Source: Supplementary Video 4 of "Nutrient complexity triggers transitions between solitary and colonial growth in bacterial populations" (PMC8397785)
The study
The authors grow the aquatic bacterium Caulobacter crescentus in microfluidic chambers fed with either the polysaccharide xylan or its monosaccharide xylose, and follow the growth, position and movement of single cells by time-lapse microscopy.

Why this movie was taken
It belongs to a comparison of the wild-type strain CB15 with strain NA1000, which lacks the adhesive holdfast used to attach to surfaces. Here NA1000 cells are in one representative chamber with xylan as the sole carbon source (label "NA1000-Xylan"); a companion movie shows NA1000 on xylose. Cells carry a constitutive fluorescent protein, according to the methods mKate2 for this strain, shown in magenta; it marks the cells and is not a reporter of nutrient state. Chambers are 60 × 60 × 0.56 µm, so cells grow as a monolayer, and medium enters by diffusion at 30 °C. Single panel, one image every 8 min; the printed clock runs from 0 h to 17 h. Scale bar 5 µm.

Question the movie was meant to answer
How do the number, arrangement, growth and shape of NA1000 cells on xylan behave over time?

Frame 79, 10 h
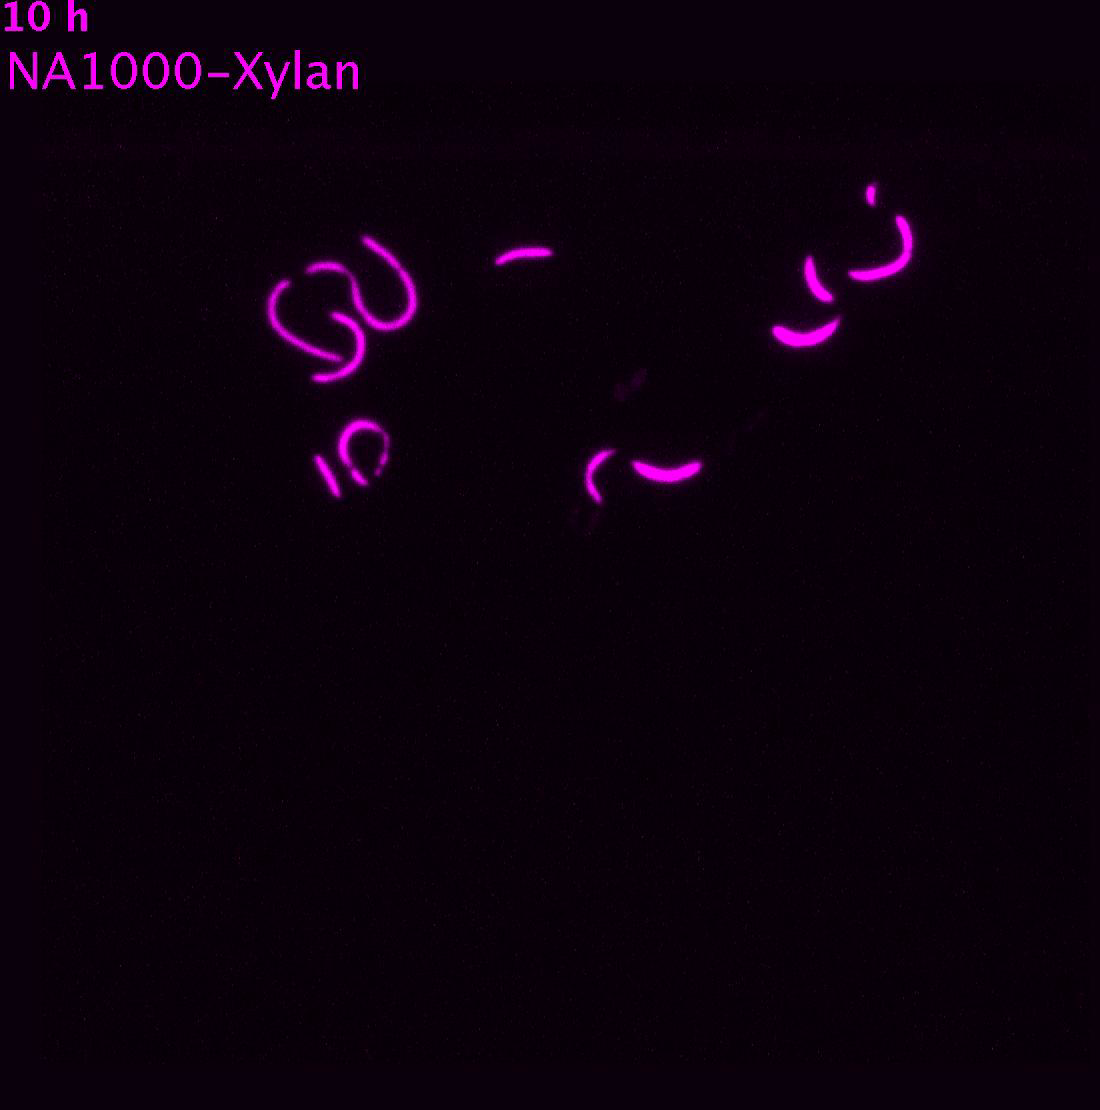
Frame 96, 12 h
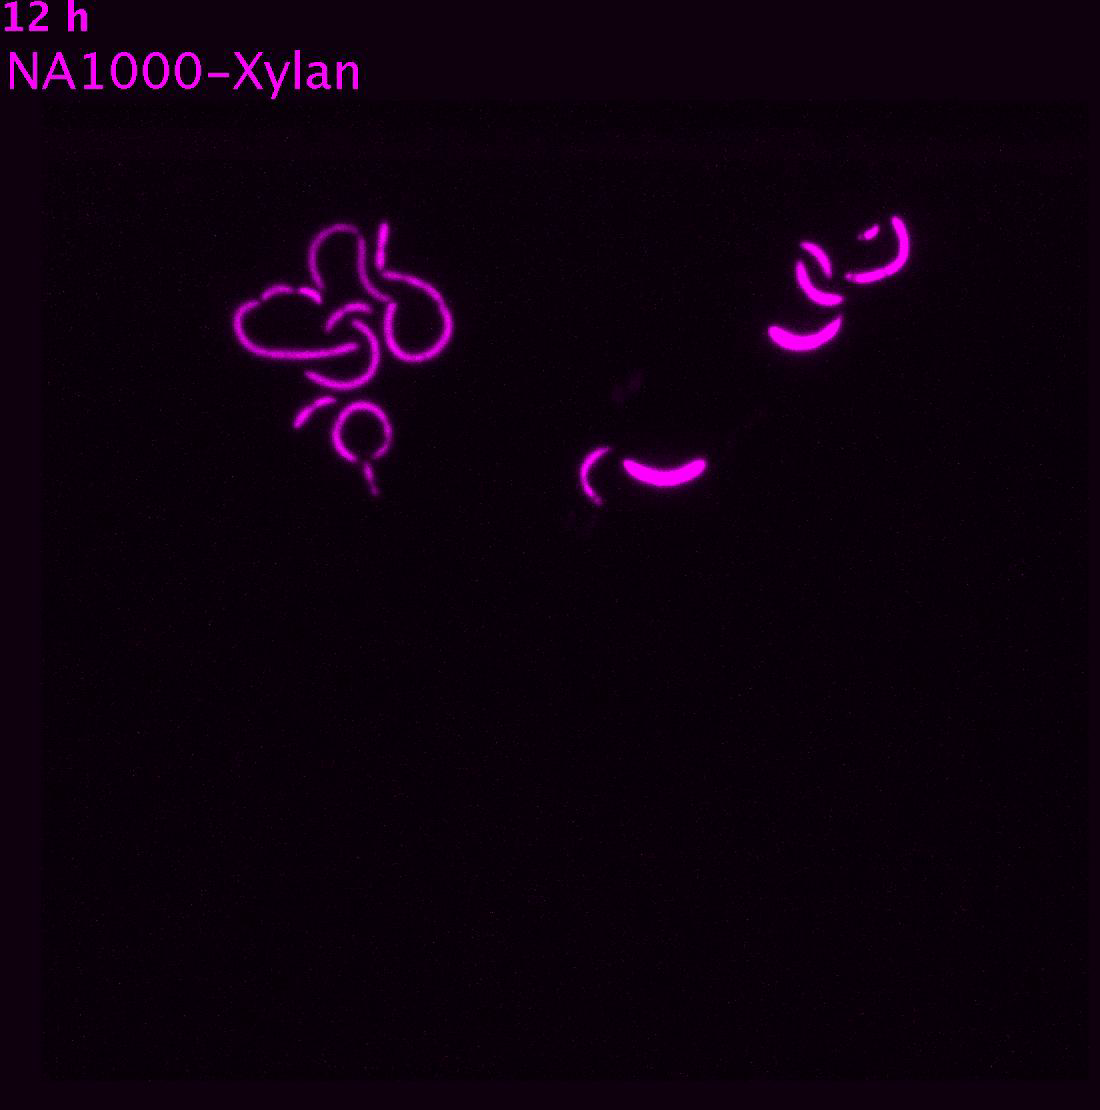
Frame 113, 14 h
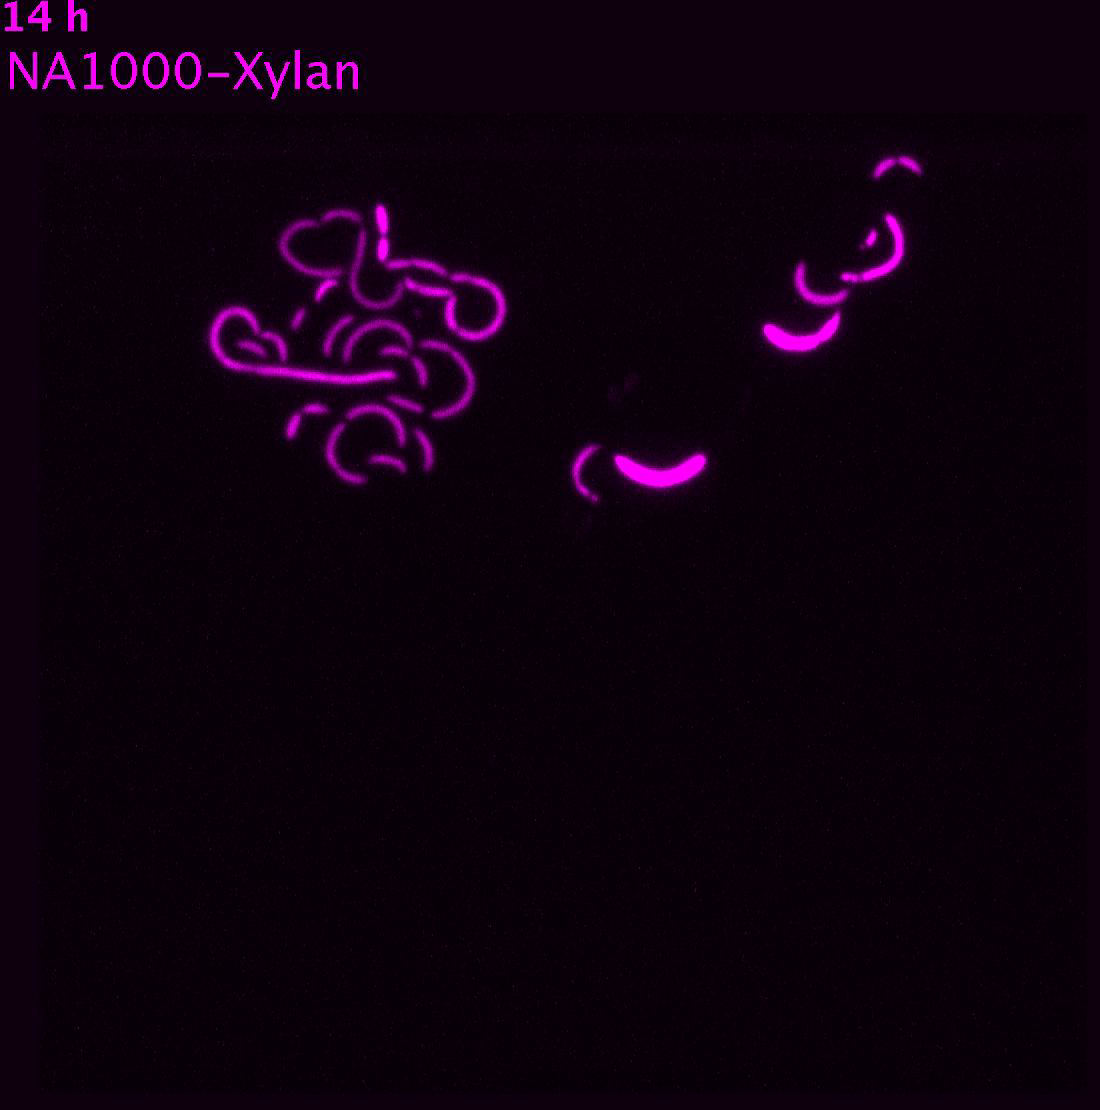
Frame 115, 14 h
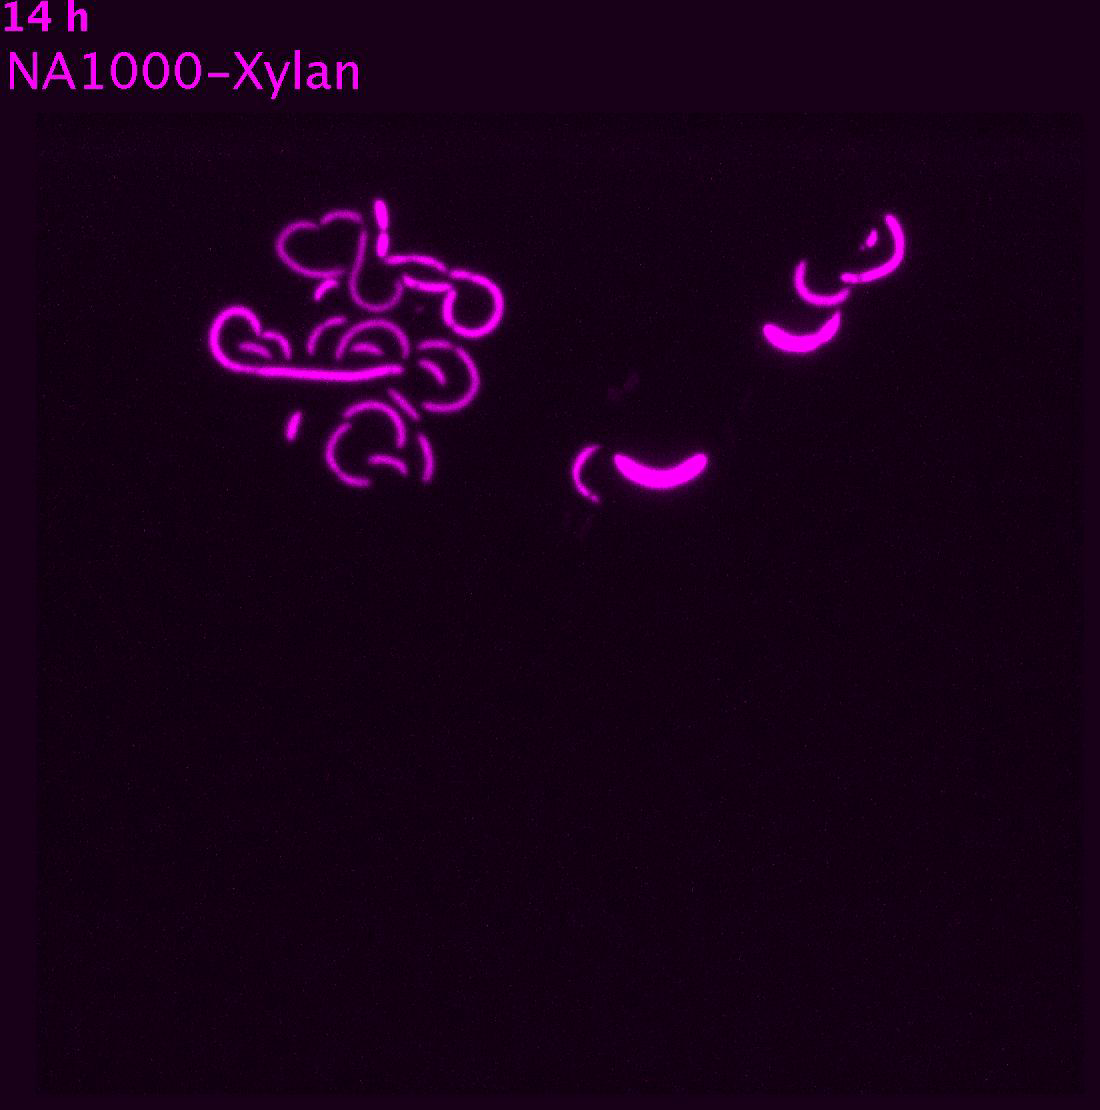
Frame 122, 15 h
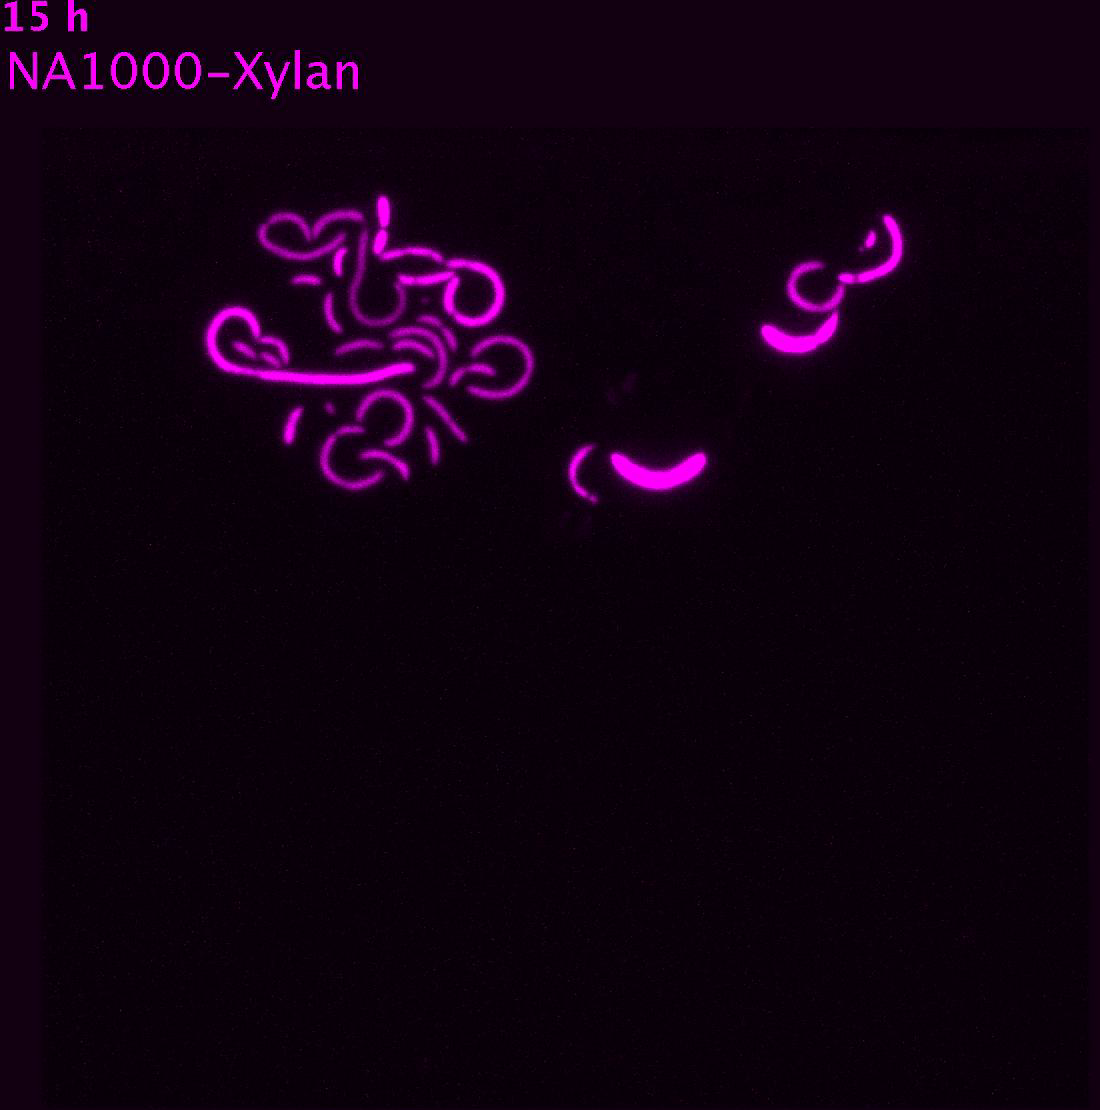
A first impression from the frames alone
Long filaments repeatedly shed short cells of similar size from their ends while their middles stay undivided. Seen: gaps appear near filament ends and release short, roughly swarmer-sized cells one after another. The left filament accumulates several inside its hook, and the right loop sheds from both ends. Known: in Caulobacter, MipZ inhibits FtsZ near poles and favours mid-cell. Filaments of other bacteria can also divide near their ends. Inference: the distance from the pole seems set while filament length does not matter, so a filament could keep producing normal-sized dispersing cells while remaining in place. Septation resumes nearer the middle later (about 16 h), so the bias may change with time.

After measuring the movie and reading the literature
Long bacterial filaments divide near ends and middle
In one chamber, long misshapen Caulobacter filaments pinched off short cells near their ends in 10 of 16 divisions but divided well inside the filament in 5 of 16, so the idea that they only shed uniform cells from their ends is not supported.

The test that would settle how these filaments place their septa, a marker for FtsZ, MipZ, membrane or DNA, cannot be run here. Cause is therefore untested; what follows concerns where visible gaps open.

Caulobacter normally divides once, near mid-cell. In this chamber the holdfast-less strain NA1000 grows coiled filaments, and the first reader proposed that they shed uniform short cells from their ends while their middles stay whole.

Shedding near ends is real: 10 of 16 filament divisions in frames 82-113 lie below a quarter of the length, some filaments losing cells from both ends. The display change begins only at frame 114.

The rest does not hold on xylan. Five of 16 divisions lie at 0.31-0.50 of the length. Ten of 16 is no more than even placement gives (p = 0.45). Over 18 divisions, pole distance runs from 1.1 to 6.3 µm and rises with length (rho 0.62, p = 0.006), though events are related, dropping one lineage gives p = 0.052, and random placement would often produce such a trend. So a fixed distance is disfavoured, but random placement is not excluded.

The key example, the left filament, shed two visible cells; others in its hook came from the neighbouring arc. A dip in its middle deepens from 0.10 to 0.39 over frames 97-105 at constant relative position, where the measure gave 0.01 earlier and at most 0.09 elsewhere. It looks like a constriction, but never visibly opens, and saturation hides the end. A shallower dip near the end of the right loop also never opened during frames 90-103, so a dip alone does not prove a septum.

The companion xylose movie cuts both ways. Filaments divide there too, so xylan is not required; but 5 of 6 pieces are strikingly uniform, 1.3-1.8 µm, as the reader's idea predicts, with one division at 0.46. Wild-type CB15 showed no comparable filaments in the frames viewed.

The source paper mentions only morphological defects; its Supplementary Fig. 8 image could not be opened. Filaments of uropathogenic E. coli pinch off cells from both ends and divide internally, and Caulobacter filaments are known to resume division in fresh medium. What remains new is a small set of septum positions in NA1000. The ordinary reading, several permissible sites completing at different times, is the most likely, at about 0.6.

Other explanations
1. Fixed distance from the pole whatever the length (first reader). For: 5 of 6 xylose pieces 1.3-1.8 µm, CV 0.11; no length trend provable there (rho 0.67, p = 0.22, n = 5). Against, on xylan: CV 0.50, 5 of 16 medial, distance rises with length (rho 0.62, p = 0.006, n = 18). Limits of that test: events are related; leaving out the right-loop lineage gives p = 0.052, leaving out the lower arc p = 0.047; distance at opening may exceed distance at initiation because arms grow. In the terminal subset rho is 0.80 (n = 10), but that subset is chosen by fraction, which builds in a trend. Probability 0.15.
2. Random placement outside a polar exclusion. For: KS p = 0.43-0.45; random placement with 0.8 µm exclusion gives rho median 0.38, 5-95% -0.02 to 0.69, which includes the observed 0.62. Against: only low power, n = 18. Cannot be separated from the best explanation. Probability 0.15.
3. Chains of already separated cells. Closed septa below resolution are possible. Against: flat profiles before gaps form in the left filament (elsewhere depth at most 0.09). Probability 0.08.
4. Artefact. Display shift starts at f114, after the window; gaps persist and pieces move apart. Probability 0.02.

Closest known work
Nearest: PMC9233674 (opened by passages). E. coli UTI89 filaments reverting to rods pinch off cells successively from both ends with quite consistent newborn length (about 4.7-4.9 µm); about 75% of first divisions are away from midcell, mostly towards the poles; rings form preferentially near 1/4, 1/2, 3/4. Same: mixed terminal and internal division. Differs: species, Min system, infection-induced filaments.
PMC6703425 (opened by passages): stationary-phase filaments of Caulobacter NA1000 resume division on fresh medium; invaginations at future division sites are marked. Same strain; no septum-to-pole measurement in the passages read.
PMC5061873 (opened by passages): FtsZ-deprived E. coli filaments keep potential septation sites that later reactivate.
PMC3355305 (opened by passages): loss of MipZ function in Caulobacter gives minicells; no filament divisions.
PMC11134071 (opening only): size partitioning in normal Caulobacter.
Left as new: only septum positions for 24 filament divisions of NA1000 on xylan (18) and xylose (6).

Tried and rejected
Automatic skeletons broke at dim stretches and crossings; replaced by geodesic traces between hand-placed ends. The f128 left-filament trace (12.4 µm) took a short cut and was dropped. A dip at 6.5-7.5 µm in the right loop is a path error. E13 and E14 long-arm traces overshoot slightly. Cells under 5 µm and the thin-ended ring fragments are left out of filament statistics. My first statement that distance rising with length is the reverse of the reader's claim is softened: random placement also gives such a trend. Five searches on filament division in Caulobacter or generally found no paper on septum position in Caulobacter filaments.

